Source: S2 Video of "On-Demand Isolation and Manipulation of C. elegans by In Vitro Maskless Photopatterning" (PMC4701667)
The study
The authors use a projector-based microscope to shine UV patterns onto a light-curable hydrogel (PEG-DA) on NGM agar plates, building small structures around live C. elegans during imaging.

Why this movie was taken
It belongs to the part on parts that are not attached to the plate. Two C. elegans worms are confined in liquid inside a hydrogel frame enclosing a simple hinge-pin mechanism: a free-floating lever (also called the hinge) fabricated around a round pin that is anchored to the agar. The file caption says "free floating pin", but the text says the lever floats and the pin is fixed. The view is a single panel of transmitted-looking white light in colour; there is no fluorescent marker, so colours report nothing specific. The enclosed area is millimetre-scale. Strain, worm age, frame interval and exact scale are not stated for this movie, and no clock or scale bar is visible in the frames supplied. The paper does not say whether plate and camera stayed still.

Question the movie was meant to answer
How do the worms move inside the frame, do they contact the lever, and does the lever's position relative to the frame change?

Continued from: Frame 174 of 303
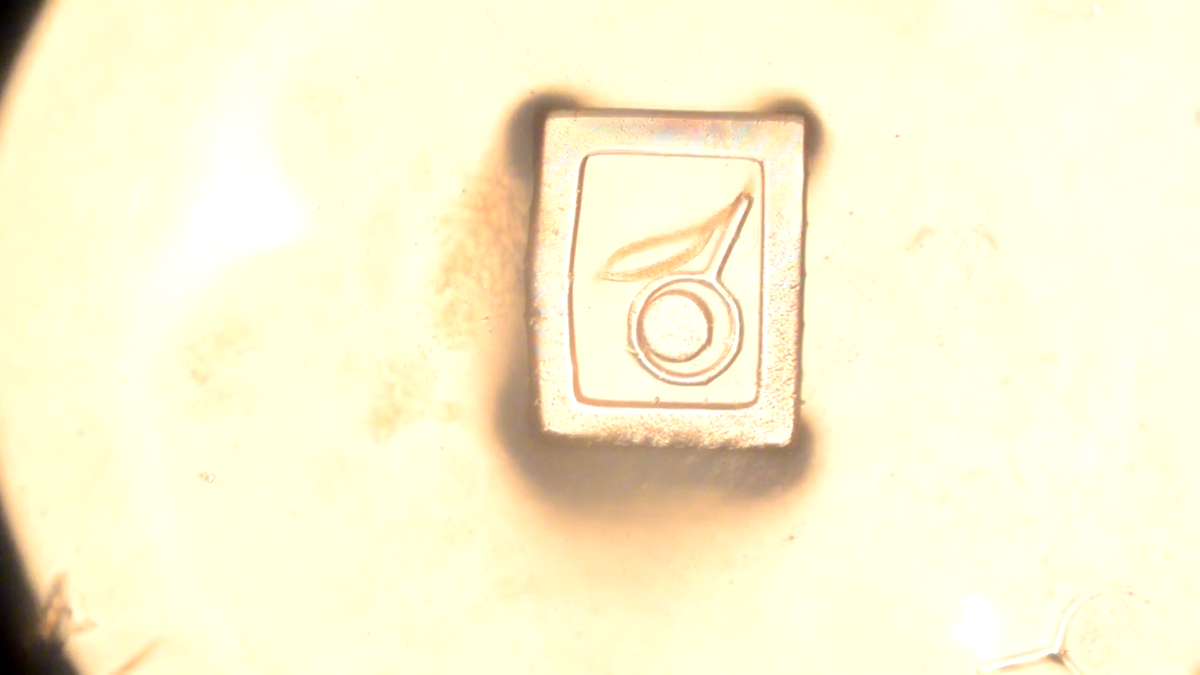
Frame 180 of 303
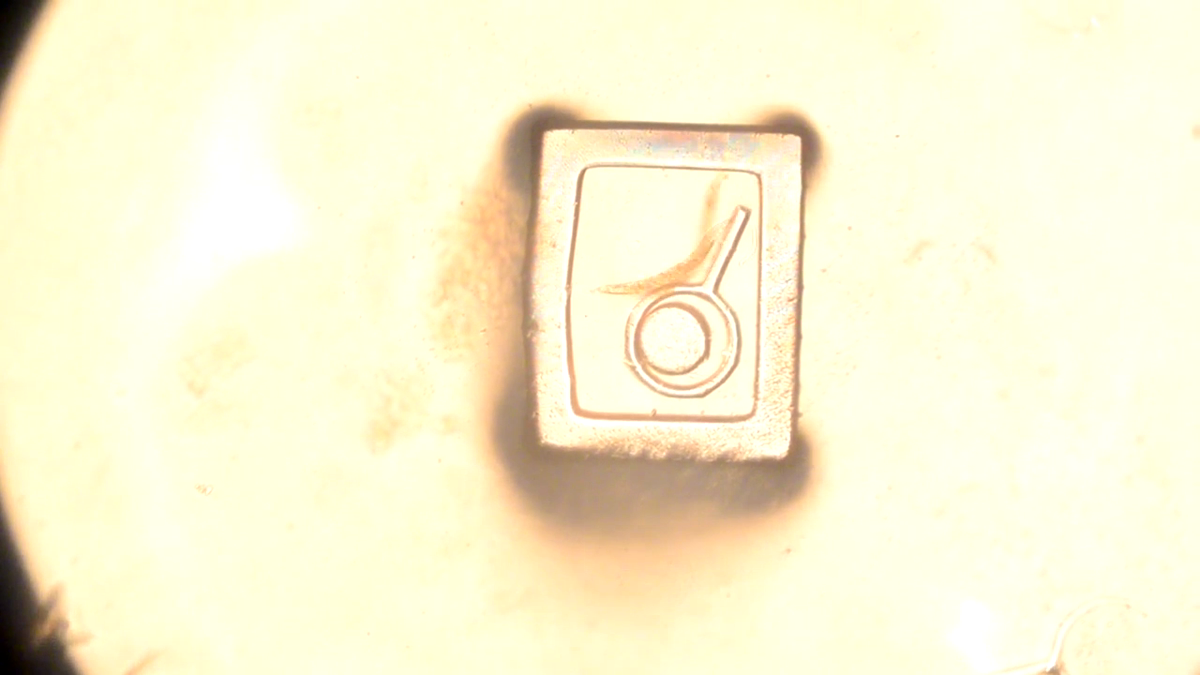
The swimmer completes the stroke it had just begun: its shallow S becomes a single deep bow toward the lever, probably as shortening of the wall-facing muscle spreads along the body while the lever-facing side relaxes. The bend deepens near the arm's tip first. The part toward the long wall straightens next, curls toward the short wall, then sweeps down against the slower worm. This order strengthens the case for a wave running away from the tip, and weakens passive bending by the tip as the whole explanation.

The swimmer's end lifts off the tip toward the short wall as its midbody closes on the slower worm beside the arm base, until their outlines nearly merge. The slower worm stays there and probably cushions the stroke. Measured against the frame, which drifts in view, the arm turns about half a degree farther and then slips back as the end leaves the tip, so nothing lasting is gained. Going from arch to bow in about seven frames fits half of the 15-frame cycle.

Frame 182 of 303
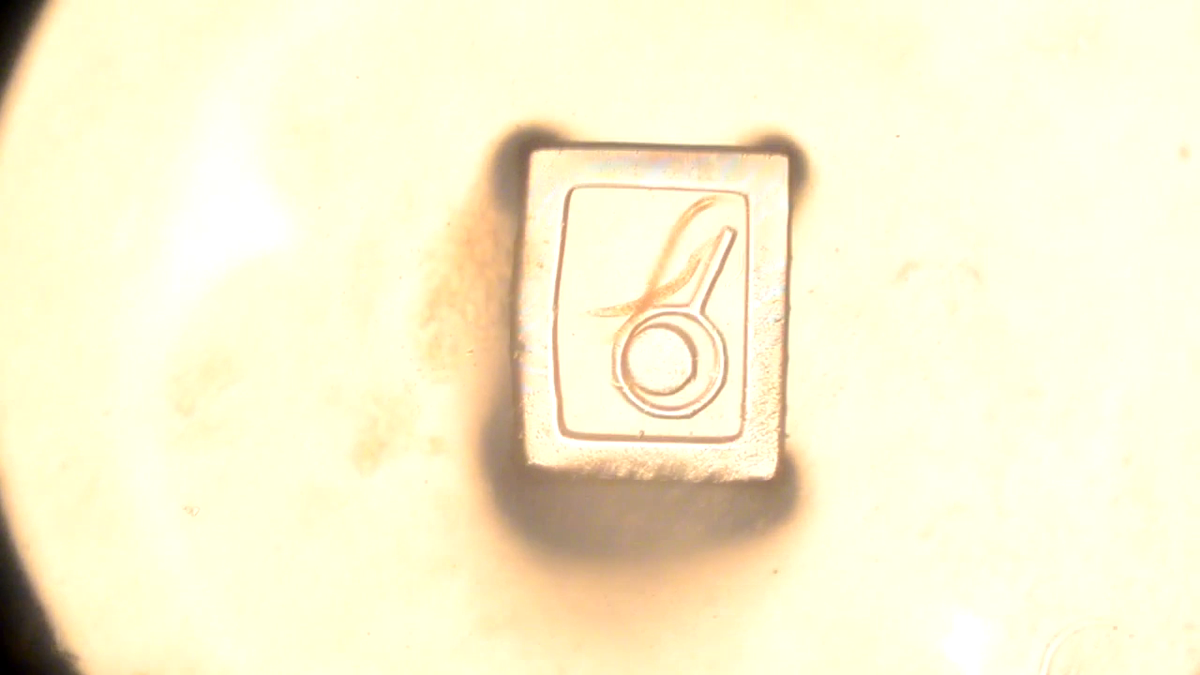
The swimmer has begun its next return stroke, and for the third time the new bend appears first near the arm's tip. There its deep bow toward the lever has reversed within two frames into an arch toward the walls, with its end hooking over beside the short wall. Nearer the ring it keeps a trace of the old bow, so the body forms a shallow S. Muscle on the lever-facing side has probably shortened near the tip while the opposite side is still active farther along, again fitting a wave running toward the ring.

As the bodies separate, the swimmer crosses over or under the slower worm and its far end reaches the ring's outer edge. The crossing implies that the liquid is deep enough for overlap, so apparent contact with the ring isn't proof of touch. The slower worm keeps its bow beside the arm base, neither visibly carried along nor reversing. Despite the shifting view, the lever's angle and off-centre ring hold against the frame.

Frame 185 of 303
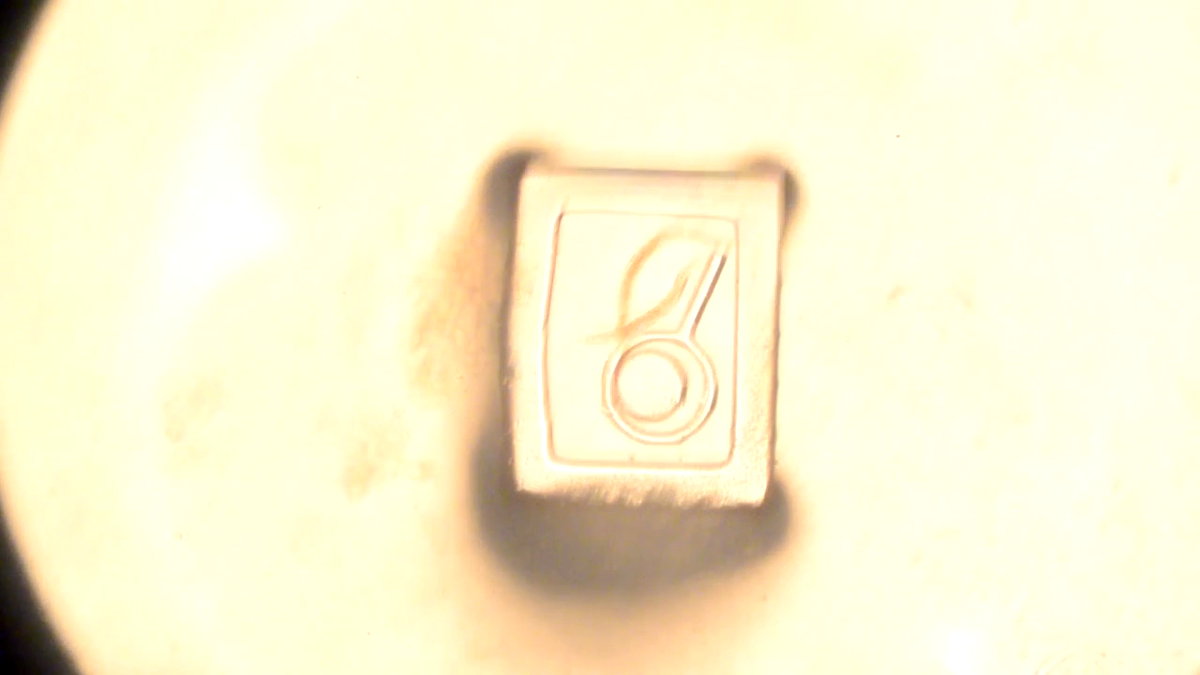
The swimmer completes its return stroke as the arch that began near the arm's tip spreads along the body toward the ring, replacing the last of the old bow. The shallow S becomes a single deep curve within about three frames, with the midbody swinging toward the long wall and the end by the tip hooking down onto or over it. Shortening of the wall-facing side is giving way to shortening of the lever-facing side, probably through the usual alternation of motor-neuron excitation and inhibition. Bow to arch takes about five frames, a little less than half of the 15-frame cycle.

The far end draws back from the ring's outer edge to where it crosses the slower worm. That worm keeps its bow beside the arm base, even as liquid must fill the widening space between them. The lever holds its place against the frame, though the moving view blurs the current image, so contact at the tip can't be judged.

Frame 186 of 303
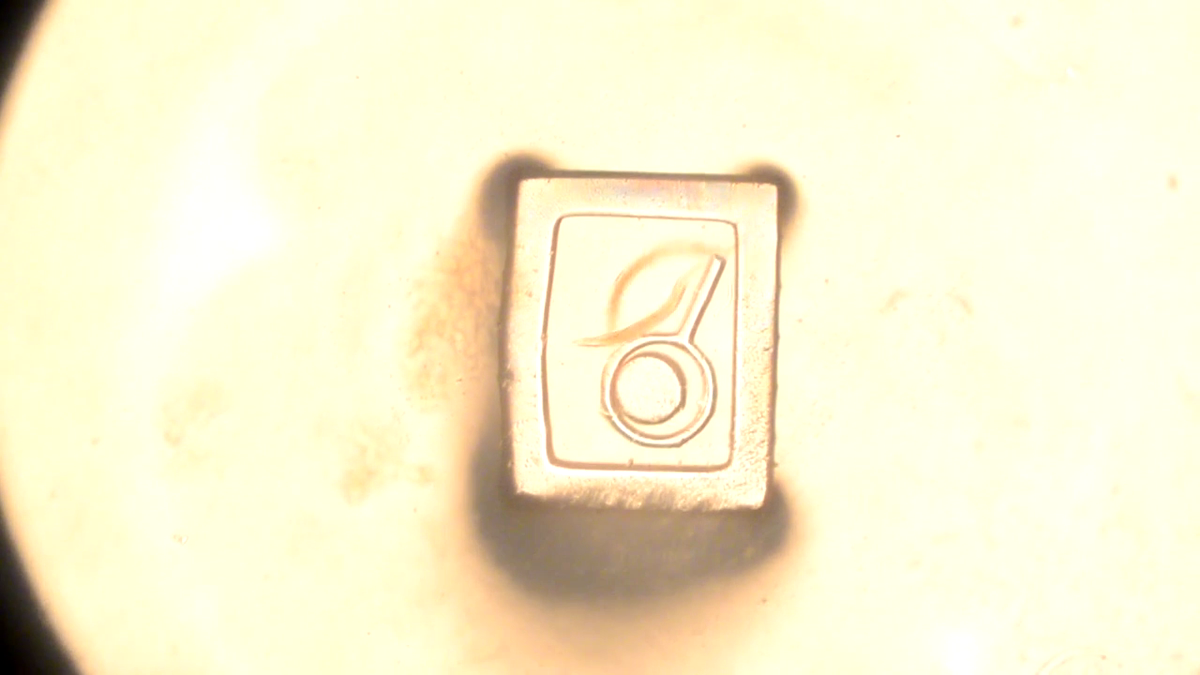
The swimmer's stroke carries on down its body: the lever-facing muscle probably stays shortened at midbody, which pushes a little farther toward the long wall while the part beside the short wall settles toward the lever. The bend's position has thus shifted away from the tip end, as expected of a wave running toward the ring. The end by the tip no longer hooks down as clearly. It lies flatter, reaching past the tip toward the opposite long wall, which could be the first sign of the next reversal. The posture best matches frame 171, 15 frames earlier, and so fits the 15-frame rhythm.

The slower worm keeps its bow beside the arm base, perhaps slipping slightly toward the long wall in the swimmer's flow, though blur in the previous view makes so small a shift uncertain. With the view steadier, the swimmer is seen against or overlapping the arm's tip, yet the lever holds its angle and off-centre ring, so any contact there exerts little effective push at this point of the stroke.

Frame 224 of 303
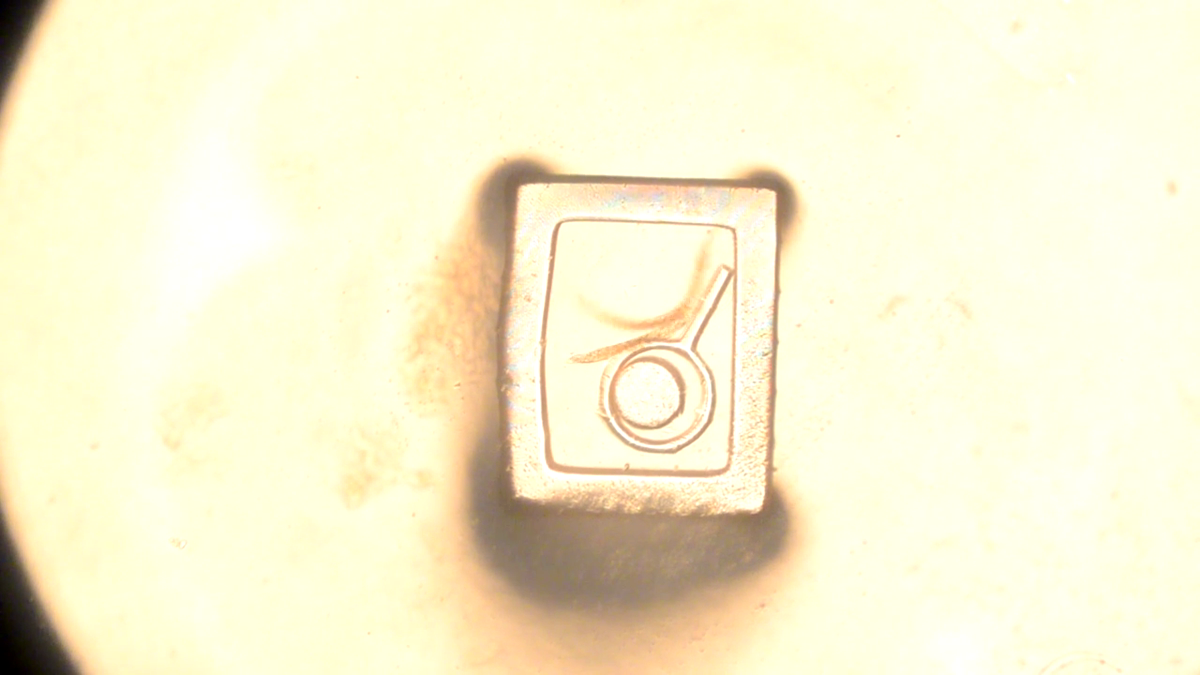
The swimmer keeps alternating its bends, and the first stroke moves the lever the most. At about frames 187–192 its wall-facing muscle shortens and its arch becomes a bow, and the arm turns about 4 degrees, bringing its tip against or almost against the opposite long wall. The turn begins as the swimmer's end sweeps onto or over the tip and is over before its midbody closes on the slower worm. A push at the tip, or liquid squeezed there, therefore explains it better than a push passed through the neighbour. The arm turns about the pin without any clear sideways shift of the ring.

The lever then keeps this position through two more arches and bows, although the swimmer's end crosses the tip each time. The wall probably blocks further rotation, and the small backward slips of earlier strokes have stopped too, so the tip may be lightly held there.

Postures recur about every 15 frames. The slower worm stays bowed throughout, its end by the arm lifting as the swimmer arches away and settling as it returns, probably carried by contact or flow. In the current bow the swimmer again lies against or over it, without lever movement.

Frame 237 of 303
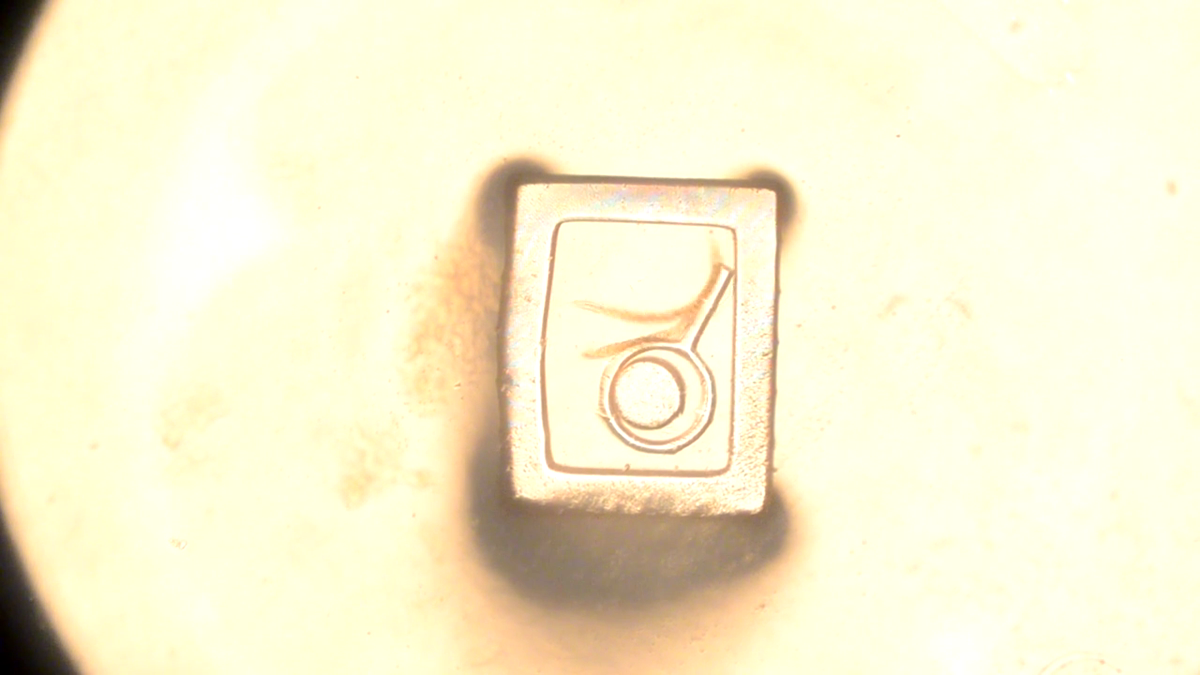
The swimmer completes most of a beat in 13 frames: from bow to deep arch by about frame 231 and back toward a bow now, slightly earlier in the stroke than at frame 224. That agrees with about 15 frames per full beat. Both reversals appear first near the arm's tip and spread toward the far end, making a shallow S in between. Body-wall muscle on each side is therefore probably still recruited in sequence along the body, even in this tight space.

The slower worm keeps a shallow bow but slides along its length toward the arm's tip as the swimmer arches away, then slips partly back as the swimmer returns. That timing suggests it is carried by contact or by liquid drawn behind its neighbour, although weak movement of its own is possible. Its body spans the angle between ring and arm, leaving liquid in the corner, so it could pass a push to both parts.

Neither stroke visibly shifts the lever. With its tip against or almost at the opposite long wall, further rotation in that direction is probably blocked, while the swimmer's withdrawal doesn't draw it back.

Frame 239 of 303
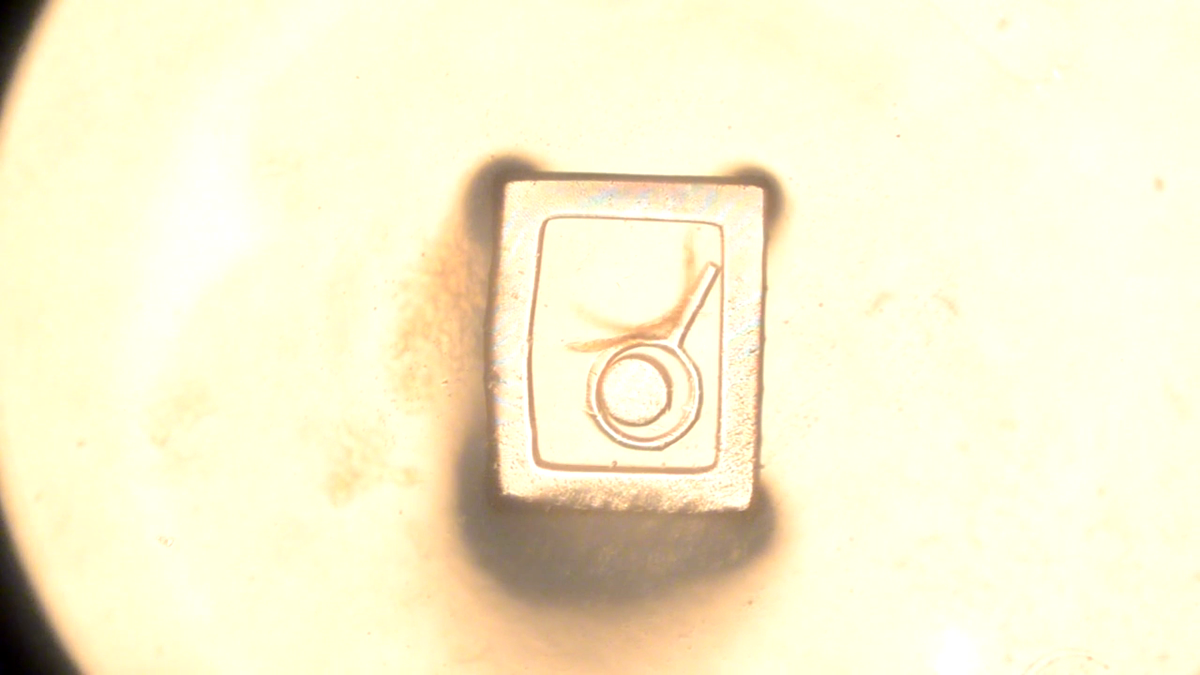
The swimmer is finishing its bow toward the lever, probably as muscle on its wall-facing side keeps shortening at midbody while the opposite side relaxes. The end near the arm's tip pulls away from the arm and points toward the short wall, while the midbody sinks into the angle between arm and ring until its outline nearly merges with the slower worm's. The far end is now the most smeared part, so it is probably still swinging while the middle is held up by its neighbour. The deep bow comes about 15 frames after the similar one at frame 224, which fits the earlier rhythm.

The slower worm lies nearly straight across the ring's edge and slips only slightly toward the long wall, perhaps pushed by the swimmer, although so small a shift is uncertain.

Measured against the frame, the arm's tip and off-centre ring hold their places, despite this apparent press near the arm base. That agrees with weak leverage there and with the opposite wall probably blocking further rotation.

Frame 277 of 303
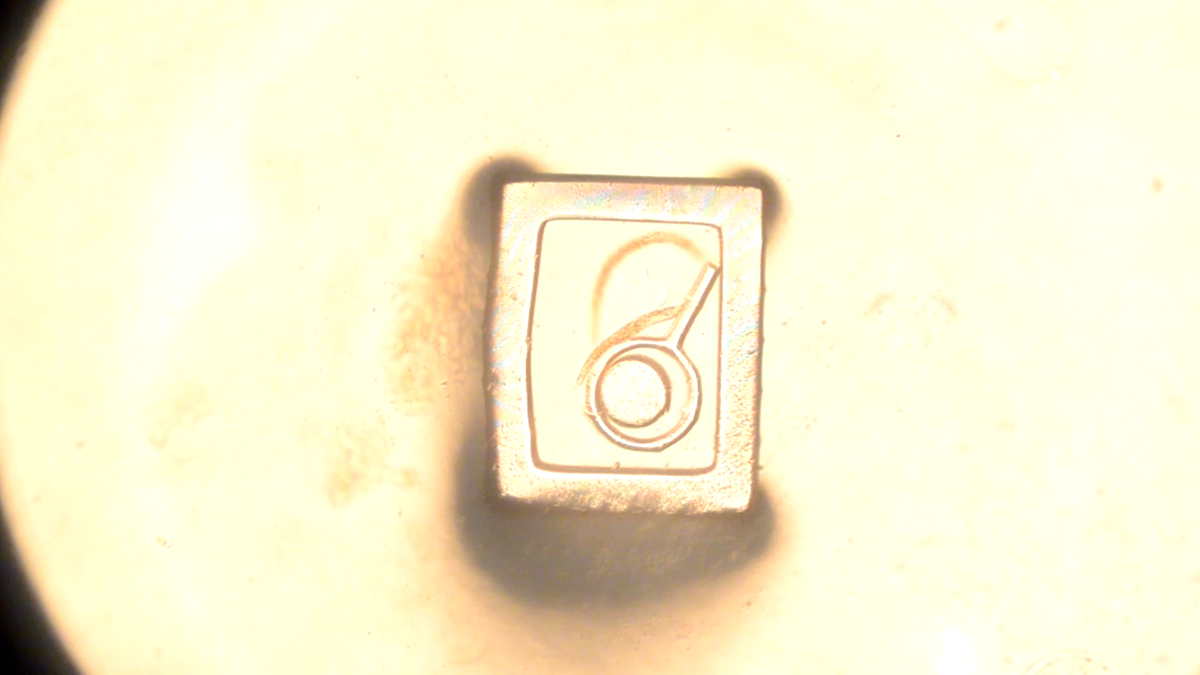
The swimmer completes about two more beats: its bow at frame 239 returns near 271, and its deep arch at 245 returns near 277. A beat now takes about 15.5 frames, slightly longer than the 15 seen just after the cut, so any slowing is small. Each reversal still appears first near the arm's tip while the far end keeps the old bend, so body-wall muscle is probably still recruited in sequence away from that end.

The slower worm has gradually reversed its shallow curve. It now drapes over the ring's edge, with one end against or near the arm and the other sliding around the ring's outer side. The new curve persists through the swimmer's next bow and arch. Being pressed around the ring by its neighbour could produce it, as could weak muscle shortening on its ring-facing side.

The worms overlap near the arm base at frame 271, yet the lever shows no clear movement, consistent with the opposite wall blocking further rotation.

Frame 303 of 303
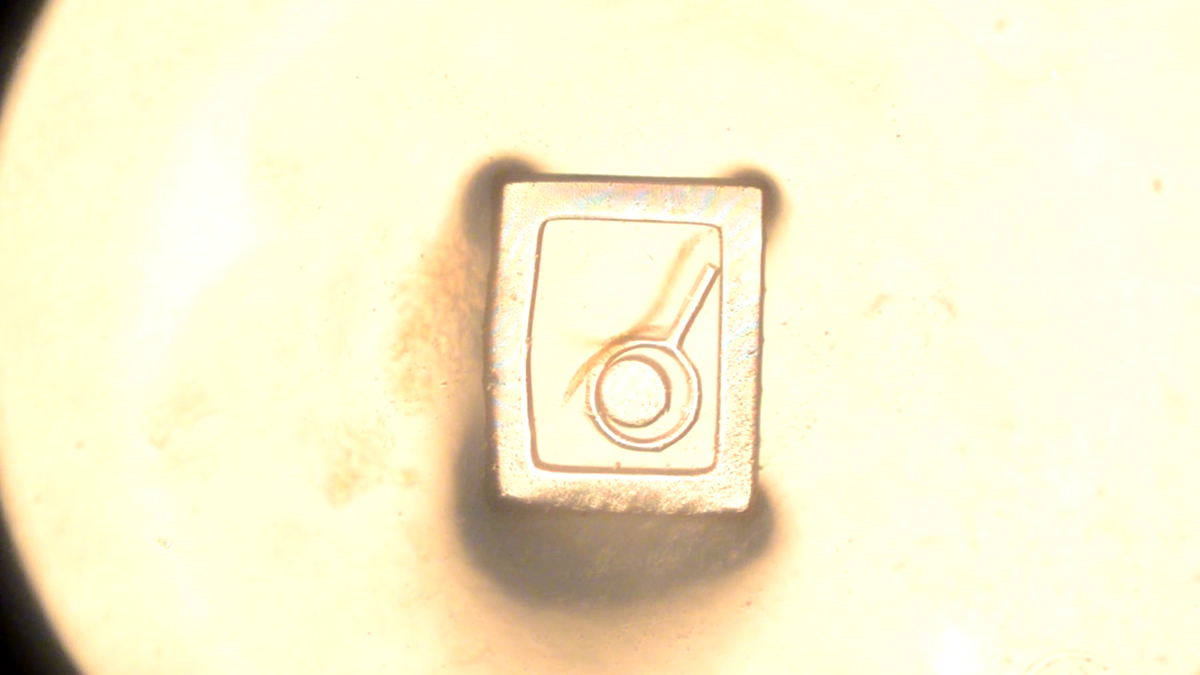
The swimmer completes about one and a half more beats. The deep arch at frame 277 recurs near 293, and the bow at 287 recurs now, so a beat takes about 16 frames. Since the cut it has lengthened gradually from about 15, a mild slowing of the motor rhythm if the frames are evenly spaced in time. Each reversal still starts near the arm's tip, leaving the opposite bend at the far end as a shallow S, as expected if muscle is recruited in sequence. Its end by the tip is already lifting toward the short wall for the next one.

In this last bow the swimmer lies along the arm and across the slower worm, which slides slightly around the ring's outer side. Similar small slips accompany earlier strokes, so it is probably being pushed, although weak movement of its own remains possible.

Despite these repeated apparent contacts, the lever holds its angle and off-centre ring. The net result of the earlier strokes therefore remains as a lasting turn of the arm, and the opposite wall probably limits any more.

